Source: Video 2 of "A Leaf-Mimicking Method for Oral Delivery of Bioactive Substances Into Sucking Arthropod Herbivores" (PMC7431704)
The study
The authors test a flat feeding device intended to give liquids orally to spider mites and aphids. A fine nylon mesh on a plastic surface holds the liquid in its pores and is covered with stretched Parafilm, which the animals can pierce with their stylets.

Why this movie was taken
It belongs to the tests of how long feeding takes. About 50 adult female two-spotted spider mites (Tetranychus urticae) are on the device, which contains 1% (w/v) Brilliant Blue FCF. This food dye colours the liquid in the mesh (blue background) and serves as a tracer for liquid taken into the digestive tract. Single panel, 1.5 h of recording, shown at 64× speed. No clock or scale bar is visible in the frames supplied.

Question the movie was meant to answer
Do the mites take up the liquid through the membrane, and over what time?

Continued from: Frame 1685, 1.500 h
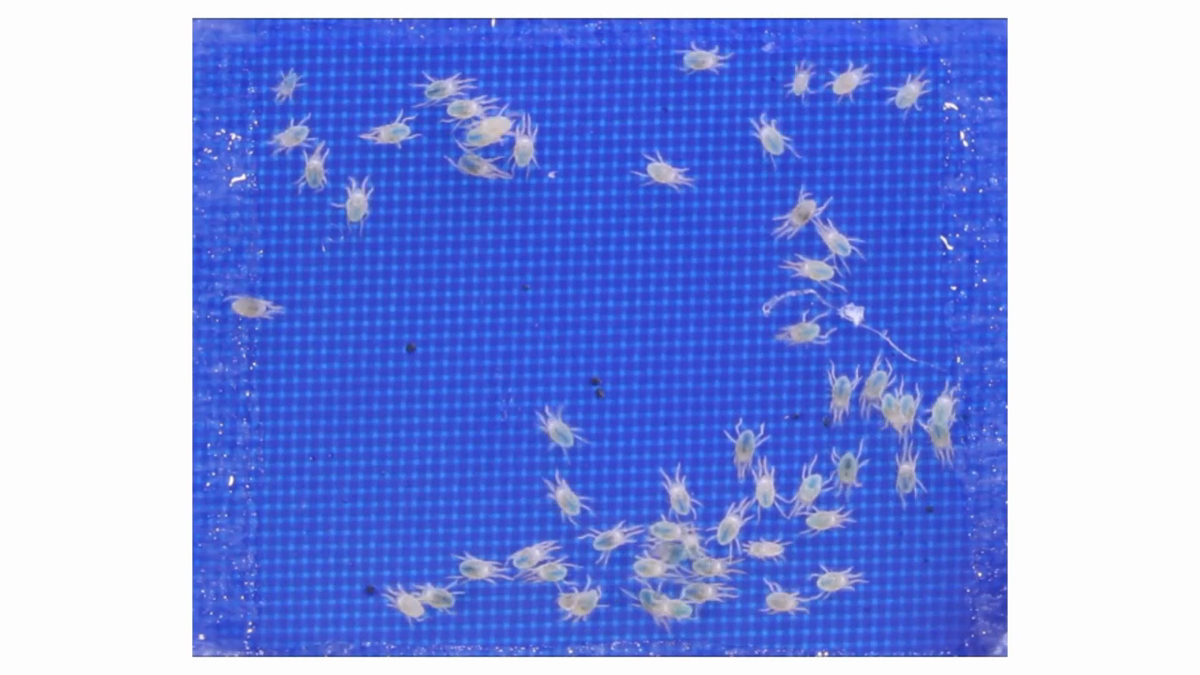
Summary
Spider mites feed by pushing a stylet through a surface and pumping liquid into the midgut. Here stretched Parafilm replaces the leaf epidermis, and swallowed dye shows through the translucent back. Nearly all mites begin pale (0.000 h). About six to ten carry dye by 5 minutes, 13 to 15 by 10 minutes, about 20 by 14 minutes, half by 25 to 31 minutes, nearly two thirds by 39 minutes, and seven in ten or more from about 50 minutes to the end. Individual females colour while holding their place, two within about 20 seconds (near 11.0 and 29.0 minutes), consistent with rapid midgut filling.

The dye then changes place. Early carriers are tinted across most of the back; from about 0.9 h the sides pale and a midline streak remains, as expected if dye leaves the caeca for the posterior midgut, which this dye is known to enter (PMC6142783). One female in place from 39.9 minutes to the end shows the whole shift. Five dark pellets, probably faeces, appear at about 4.6, 8.8, 41.0, 70.4 and 81.1 minutes.

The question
The movie answers mostly. Uptake is well supported: females colour in place (1.7 to 2.5, 5.8 to 6.6, 11.0 to 11.3 and 28.9 to 29.2 minutes), and a pale female on the same device stays undyed for 1.5 hours, which argues against show-through. Piercing is inferred, since neither stylets nor intact Parafilm can be checked. Intake starts within minutes, but its spread to most mites takes up to an hour. Part of the later rise may be small meals becoming visible as dye concentrates. About a quarter of the mites show no dye at a given late moment. Bout length, volume and drinking at 1.500 h remain unresolved, because tint reflects intake minus loss.

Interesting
1. Whole-body tint fades while a midline streak persists. The shift is clear in the population and in one tracked female; the posterior midgut as its site is probable. Five pellets seem too few to explain the fading, although one female lost about half her tint as a pellet appeared behind her. Slower drinking, transit and fluid excretion could all contribute. Close-up filming, and moving fed mites to undyed liquid, would separate them.

2. Stillness and feeding separate. One solitary pale female keeps her place for well over an hour without dye, a dyed female stays about 50 minutes while her sides pale, and a small mite still for nearly an hour starts moving its legs at about 58 minutes, before any contact. Torpor, illness, quiescence or failed probing are guesses. Gentle touch and electrical recording of probing would distinguish them.

3. Small tinted mites occur, and one stays at a female's rear for about three minutes. Males may have been included and may drink. Tint is fairly secure, sex and mating are moderately likely. Sexing under a microscope, feeding males alone and checking females for sperm would test this.

